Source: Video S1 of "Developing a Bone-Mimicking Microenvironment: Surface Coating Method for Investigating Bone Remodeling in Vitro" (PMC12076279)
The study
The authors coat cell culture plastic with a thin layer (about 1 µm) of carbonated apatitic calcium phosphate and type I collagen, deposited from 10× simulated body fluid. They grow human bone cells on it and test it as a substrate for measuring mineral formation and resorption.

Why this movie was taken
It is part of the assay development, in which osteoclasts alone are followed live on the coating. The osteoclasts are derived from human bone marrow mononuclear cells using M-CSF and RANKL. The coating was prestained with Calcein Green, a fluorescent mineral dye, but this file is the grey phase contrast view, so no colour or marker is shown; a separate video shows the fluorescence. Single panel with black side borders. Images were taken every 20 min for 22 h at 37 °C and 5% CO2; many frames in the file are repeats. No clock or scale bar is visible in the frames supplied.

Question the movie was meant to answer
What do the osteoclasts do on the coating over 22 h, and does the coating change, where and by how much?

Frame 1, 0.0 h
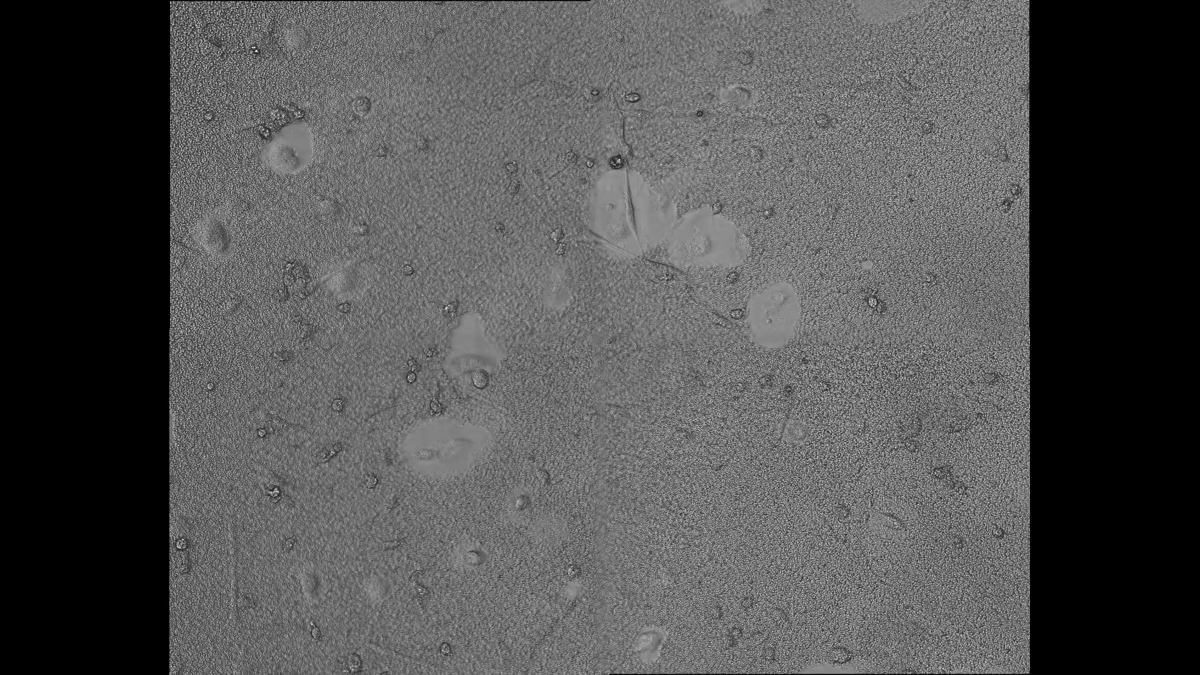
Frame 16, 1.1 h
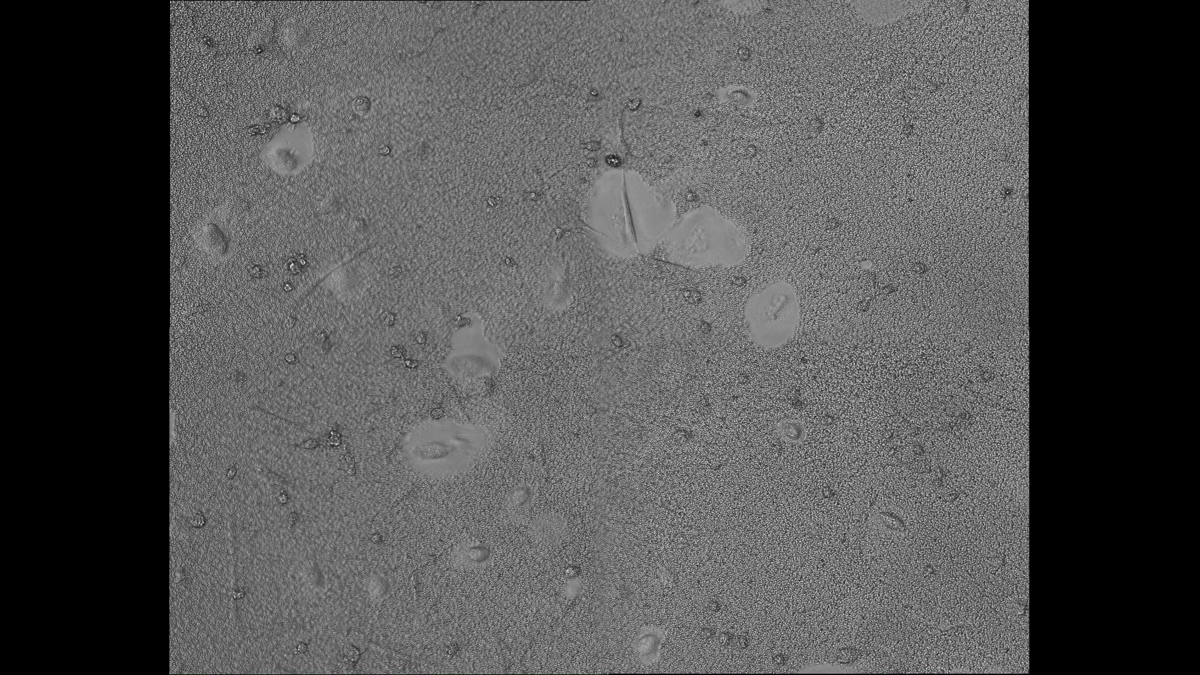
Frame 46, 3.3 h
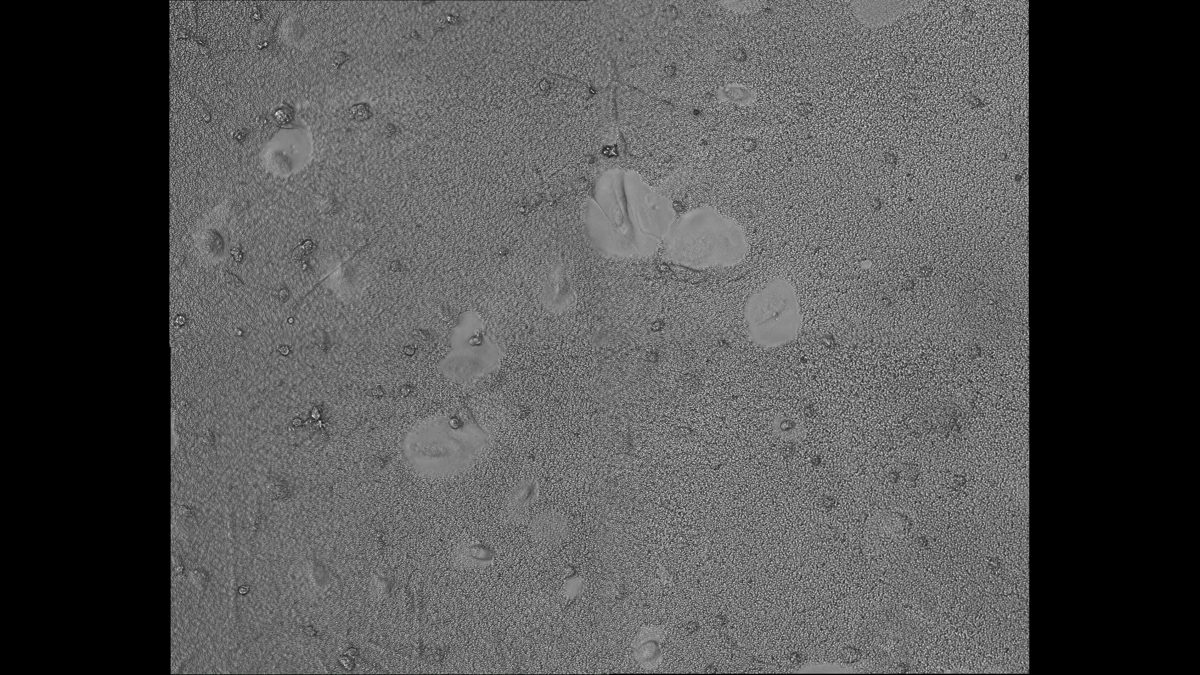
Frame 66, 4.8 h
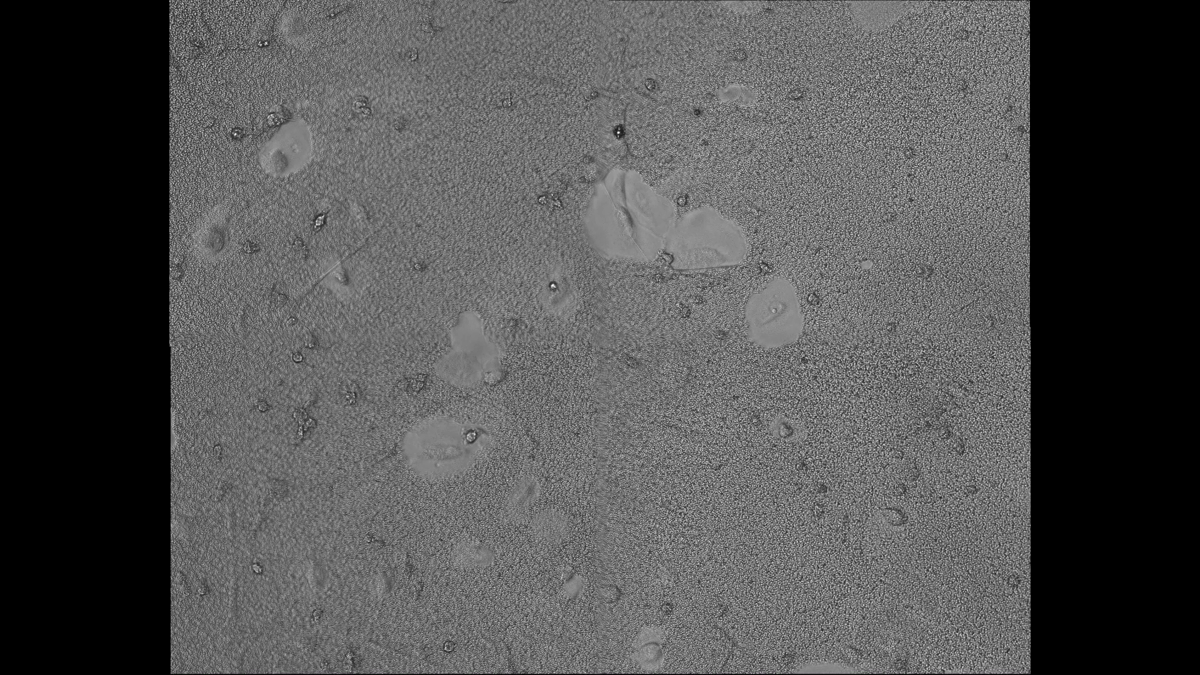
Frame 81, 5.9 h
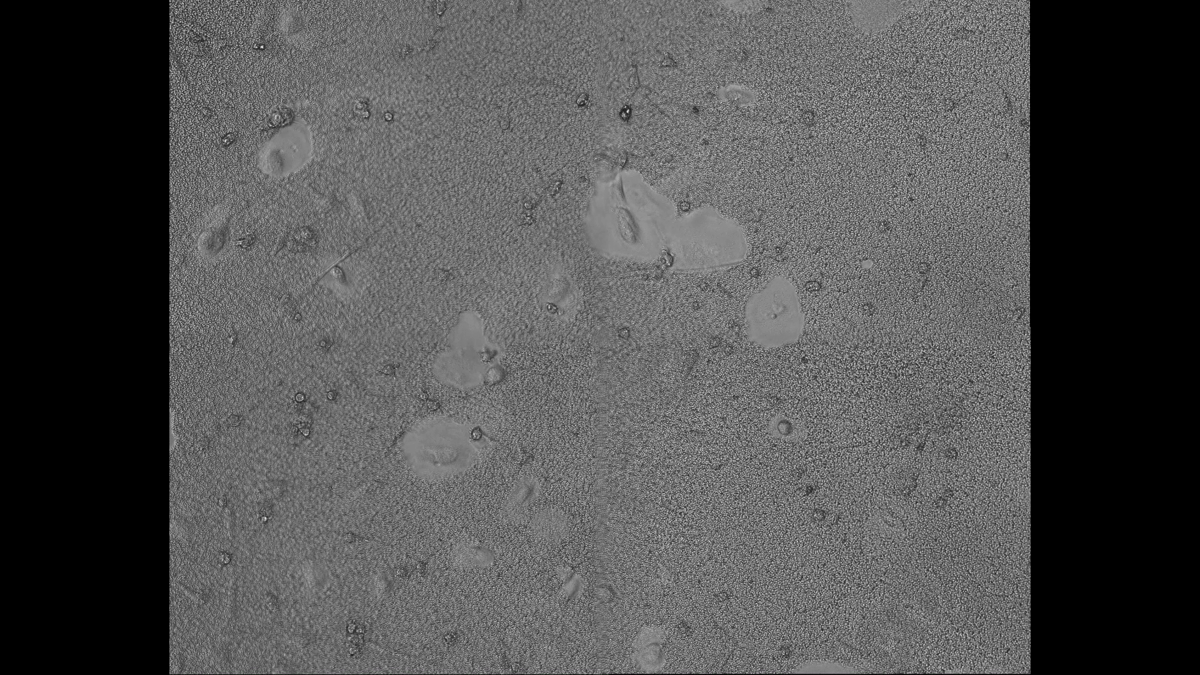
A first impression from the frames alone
Boundary between two osteoclasts disappears: possible fusion of two resorbing cells. Seen: at 0.0-4.8 h a fine line crosses the constriction and each half has its own raised or granular area. From about 5.9-7.0 h the line is hard to find and smooth ground is continuous. The granular island in the right half then shrinks and fades by about 10.6-11.0 h. After that the main raised body sits in the left half, with processes crossing the whole patch. Known: mature osteoclasts can fuse with one another. Inference: two neighbours may have joined and pooled their contents, rather than one spreading or leaving. Earlier notes tested fusion only for small round cells.

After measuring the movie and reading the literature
Border between neighbouring osteoclasts opens; fusion not shown
In one pair of joined holes, the line between neighbouring bone-dissolving cells disappears at about 6 hours, but a granular cell body stays apart afterwards and a border crosses the same place again late on, so the movie does not show that the cells fused.

This rests on one pair, one event, one culture, and the decisive test of fusion (membrane and nuclear or cytoplasmic labels) cannot be run on these files.

Two joined resorption pits hold osteoclasts separated at first by a fine line across the constriction. The first reader saw the line go and a granular island fade, and suggested fusion. The loss is real: by eye the line is in all 16 distinct images to frame 79 and gone in its original form at frame 84, about 5.9 h. An automatic contrast score falls too, but null lines reach the same values, so it proves little. Drift is about a pixel.

Two further observations weaken the reading of one cell per half. The line is one arm of a Y with another border in the left pit, so more than two cells are probable. And after it goes, the granular body stays a separate mass with its own trailing edge and a smooth strip before the left body. It fades by eye at 10-12 h, though the texture score shows no steady loss, and no transfer into the left cell is seen. Edges reappear near the constriction from frame 94, the right half is granular again by frames 209-264, and a double border crosses the constriction at 20-22 h. A newcomer or a later split could also produce that border.

The calcein movie of the same field corrects the mineral story, including my own first version. The pits were already one connected dark area in 20 of 20 early images at three thresholds. A weak ridge is detectable only in frames 4-14, over four hours before the line is lost. A coating spike below the constriction is removed at about frames 54-84, overlapping the loss. That it pinned the contact is a guess from one coincidence. I found no second usable pair to test it.

Separate cells with a rearranged contact is the best account (about 70%); fusion, with or without later division, is about 18%; a coating residue about 10%. Against my reading, the dark area in the calcein pit is continuous across the constriction after the line goes, as fusion would predict, but two abutting cells would look the same.

The source paper uses this recording type for resorbed area (Figure 8D-H, Table 3, n = 1), and keyword searches found no account of fusion or borders. Fusion itself would not be new: osteoclasts have been filmed fusing while resorbing (PMC10978898), and fusing, splitting and re-fusing (PMC3349023). Interest is low.

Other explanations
1. True fusion, with or without later fission (about 18%). For: the line goes within about one 20-min interval after long broad contact; the dark area inside the pit is continuous across the constriction, though two abutting cells would look alike; granularity fades at about 10-12 h; fusion of resorbing osteoclasts is known (PMC10978898). Against: the granular body keeps its own edges, no transfer is seen, a border is present late. Membrane continuity: untested.
2. Pure coating or collagen residue (about 10%). For: the line joins two coating tips, is nearly fixed, with a weak early calcein ridge. Against: no detectable ridge by frames 19-29 while the line lasts to frame 79; pits connected in calcein from frame 4. A thin unstained collagen septum is not excluded.
3. Drift, focus or repeated-frame artefact (about 2%). Jitter is about 1 px and coating texture stays sharp.

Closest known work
Nearest: PMC10978898 (opened, passages): osteoclasts on bone filmed fusing while resorbing, with faster resorption afterwards. Same: live, resorbing neighbours joining. Differs: fusion is reported there; here it is not demonstrated. Left as new: only the untested idea that a coating remnant holds the contact.
PMC3349023 (opened): phase-contrast movies of multinucleated osteoclasts fusing, splitting and re-fusing. Covers fusion and fusion-then-fission; differs in mouse and rabbit cells.
PMC6221100 (opened, passages): human osteoclast fusion by phase time-lapse every 21 min, including multi-multi pairs and broad contact; nuclei counted per partner, not possible for this pair.
PMC5550915 (opened in part): zipper-like actin structure at contacts between osteoclasts; a possible identity for the line, untested.
PMC5482982 (opened, keyword search only): resorption while moving; only reference-list hits returned.
PMC4048669 (opened, passages): fusion partner heterogeneity.
PMC9437204 (opened, passages): resorption of a calcium phosphate layer by impedance; no border imaging in the passages.

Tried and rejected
Line contrast as sole evidence: nulls reach the same values. Texture energy as granule mass: non-specific, no steady loss, so it confirms neither fading nor transfer. Box medians of texture and calcein: calcein in the pit rises with time while the coating is steady; used only qualitatively. Phase-calcein alignment varied by several px between methods, so the ridge was sought over +/-3 px. My first account, the last mineral strip closing the gap until 6 h: dropped, as the pits are connected from frame 4 at 3 of 3 thresholds. Other merging pits as controls: a supposed main-pit and lower-left join changed area and partners with threshold, and a bottom-edge join appeared at 2 of 3; none was usable. Of three comparison crops, one missed its target pit and none gave a joined pair. Calcein shadow as proof of shared cytoplasm: rejected, as abutting cells would look alike.

